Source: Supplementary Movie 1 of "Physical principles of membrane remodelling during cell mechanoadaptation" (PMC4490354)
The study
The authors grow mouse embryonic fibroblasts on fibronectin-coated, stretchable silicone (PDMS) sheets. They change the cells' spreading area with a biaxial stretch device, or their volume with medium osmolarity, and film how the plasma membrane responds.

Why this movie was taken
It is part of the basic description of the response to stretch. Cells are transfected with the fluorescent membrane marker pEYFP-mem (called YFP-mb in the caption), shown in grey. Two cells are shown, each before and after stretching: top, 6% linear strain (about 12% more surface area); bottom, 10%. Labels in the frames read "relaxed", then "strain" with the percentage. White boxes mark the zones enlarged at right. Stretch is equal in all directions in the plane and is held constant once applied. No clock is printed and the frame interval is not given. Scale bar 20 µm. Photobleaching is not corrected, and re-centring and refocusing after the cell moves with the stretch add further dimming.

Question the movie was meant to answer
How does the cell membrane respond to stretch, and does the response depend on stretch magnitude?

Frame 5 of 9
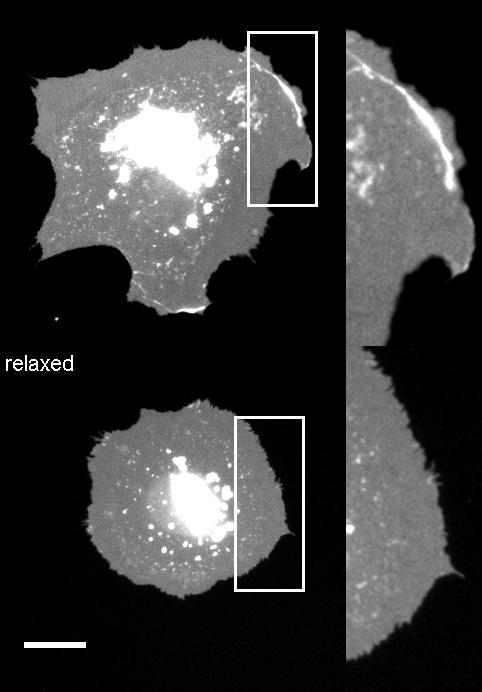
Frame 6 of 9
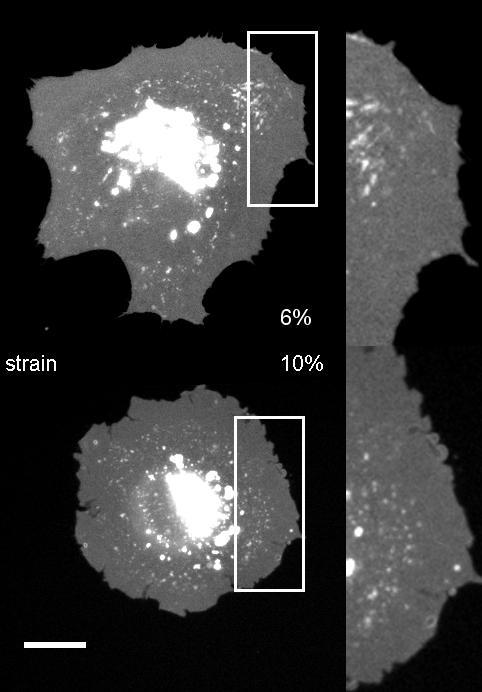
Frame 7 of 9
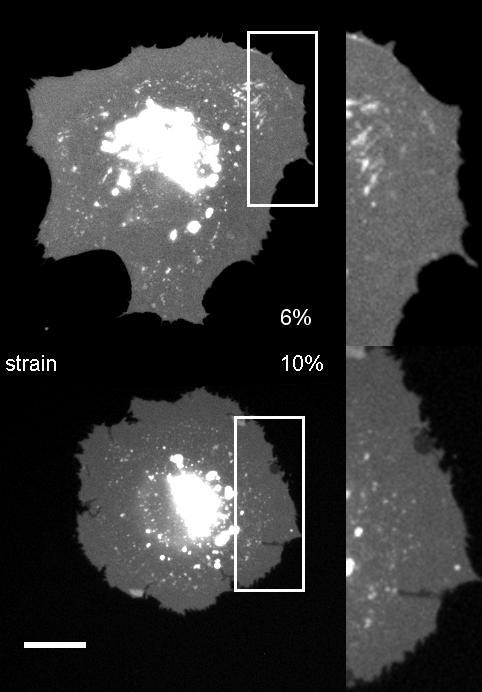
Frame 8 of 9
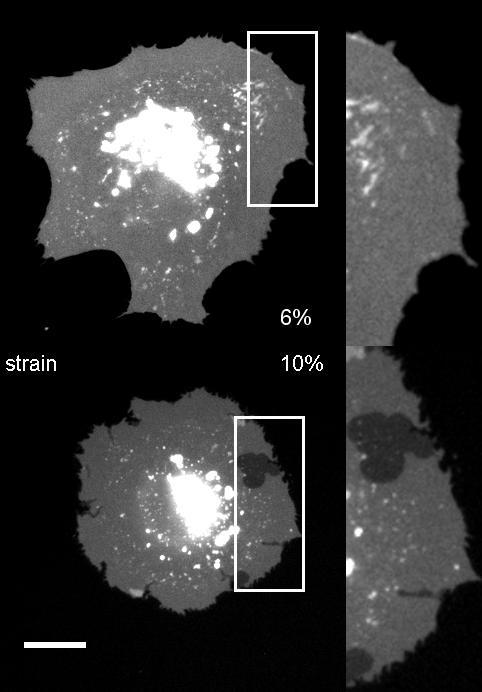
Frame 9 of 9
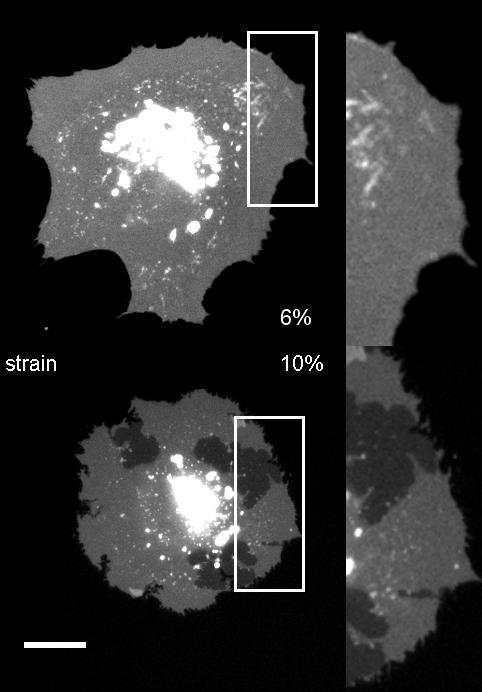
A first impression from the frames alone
Lobed half-signal openings suggest one of the two plasma membranes ruptures while the other stays on the sheet. Seen: areas with smooth, scalloped borders lose about half of the lamella's pEYFP-mem signal, stay even inside, and lack the bright rim expected of a hole bounded by curved membrane. Known: where two membranes are closely stacked, losing one should halve the label, and supported double bilayers open in lobed 'floral' pores (PMC5102442). Inference: the thin lamella of a stretched cell behaves like such a double bilayer, with local points pinning the opening edge between lobes. A through-hole would be black, and a vacuole should not remove membrane signal. The background describes nothing like this.

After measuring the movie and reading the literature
Overstretched cell seems to lose one membrane sheet
In one overstretched fibroblast, all eight measured patches of the flat margin dropped in one step to about half their membrane label, as if one of the two stacked surface membranes had torn while the other stayed; which one tore was not tested directly.

Which membrane was lost cannot be tested here: the movie has no dorsal-only label, dye or z-section, and its brightness scale is unverified. What follows comes from one cell and three frames.

A lamella is two plasma membranes with a thin layer of cytoplasm between, and a membrane label seen from above should add the two. In the fibroblast stretched by 10%, patches of lamella lose about half of that label. In 8 of 8 patches the same pixels fall to 0.45-0.52 of their value two frames earlier, while unaffected lamella keeps 0.98. Few pixels away from borders lie between the two levels, and an early patch holds its level. The patches grow from about 9 to 606 µm² as merging lobes with cusps and threads and no bright rim. Drift is zero. The same detector finds nothing comparable in eight panels of four other movies or in the 6% cell, although none of these is a direct 10% stretch.

The simplest reading is that one membrane tore while the other stayed down. A hole through both should be black. Puncta give a weak hint that the roof went: 4 of 12 survive where a patch opens, against 93% of matched controls; at a stricter threshold only 6 are left and 3 survive. Adhesion below points the same way (inference).

Some measurements do not help. Label does not pile up beside the tear; it is slightly lower there than far away (0.964 against 0.989), so the fate of the lost membrane is unknown. Patch levels range from 38 to 51 and ratios to neighbours from 0.46 to 0.58. The torn area, about 13% of the cell, is near the measured 16% area gain but below the nominal 21%, so strain release is only suggested.

Tearing itself is not new. The paper reports it, prints this cell in Fig. 1a and plots frequency against strain in Fig. 1e. Its 2% cell (Supplementary Fig. 2) and its 6% cells in Fig. 7 show no patches. The passages read mention neither a single layer nor lobes. The nearest known result is floral rupture of only the upper sheet in supported lipid double bilayers (PMC5102442). What is left as new is that this pattern appears in one stretched living cell.

Verdict: observation confirmed, 8 of 8 patches in 1 of 1 cell; one-layer loss likely; dorsal identity, pinning and cause untested.

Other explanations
- Ventral membrane tears and the dorsal one remains: same half level. About 15%. Puncta loss and adhesion argue against it, weakly.
- Both membranes torn, residue being labelled fragments or cortex on fibronectin: about 10%. Against: smooth residue near half in 8 of 8 patches; a non-linear display would weaken this argument.
- Loss of a soluble YFP pool: about 3%. Against: sharp lobes beside lamella that keeps 98%.
- Vacuole, VLD or detachment out of focus: about 2%. VLDs are bright rings.
- Bleaching, drift, splice or display artefact as cause of the patches: under 1%. Zero shift, local step, absent in the 6% cell, same patches in printed Fig. 1a.
Pinning between lobes is a reading of cusps and threads, untested.

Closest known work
PMC5102442 (opened), nearest: supported lipid double bilayers rupture in the distal bilayer only; floral pores merge and threads mark pinned sites. Same: two stacked membranes, lobed merging openings, threads, mechanical stress. Differs: pure lipid on silicon oxide, no cell, layer identity known there but not here. Left as new: the same pattern, read as one-layer loss, in one stretched cell.
PMC4490354 (source, opened): tearing of this cell and its strain dependence; not the one-layer reading in the passages read.
PMC11527205 (opened in passages): stretch rupture in a NINJ1 screen, by dye and anion entry; no single surface described there.
PMC10569792 (opened in passages): membrane shape after stretch; no one-surface tear found.
PMC7430991 and PMC10043271 (listings only): deliberately unroofed cells; rupturing liposomes with cortex.
Nine searches of the open literature found no report of one-surface rupture by substrate stretch.

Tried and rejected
- A check segmentation also took the outside of the box and rim notches as dark; replaced by the 8 interior plateaus of a check.
- Noise against intensity as a linearity test: uninformative, SD 2.97 at both levels.
- Label conservation: no pile-up beside the tear (0.964 against 0.989) and lamella falls 93 to 83 after stretch, while the 6% cell does not fall (114 to 117). This went against a simple retraction that concentrates label; bleaching and loss cannot be separated.
- Puncta at the stricter threshold: 3 of 6 survive, so weak. Between frames 7 and 8 only 3 puncta lay in the torn area, 1 kept.
- The Fisher p of a check is dropped as the headline, since puncta are not independent.
- A check sampled a wrong Movie 2 position; redone in a check. The lysed region there ends at 0.33-0.43 of lamella and drifts, so it is not a repeat.
- Frame interval about 10 s is inferred from Fig. 1a only.

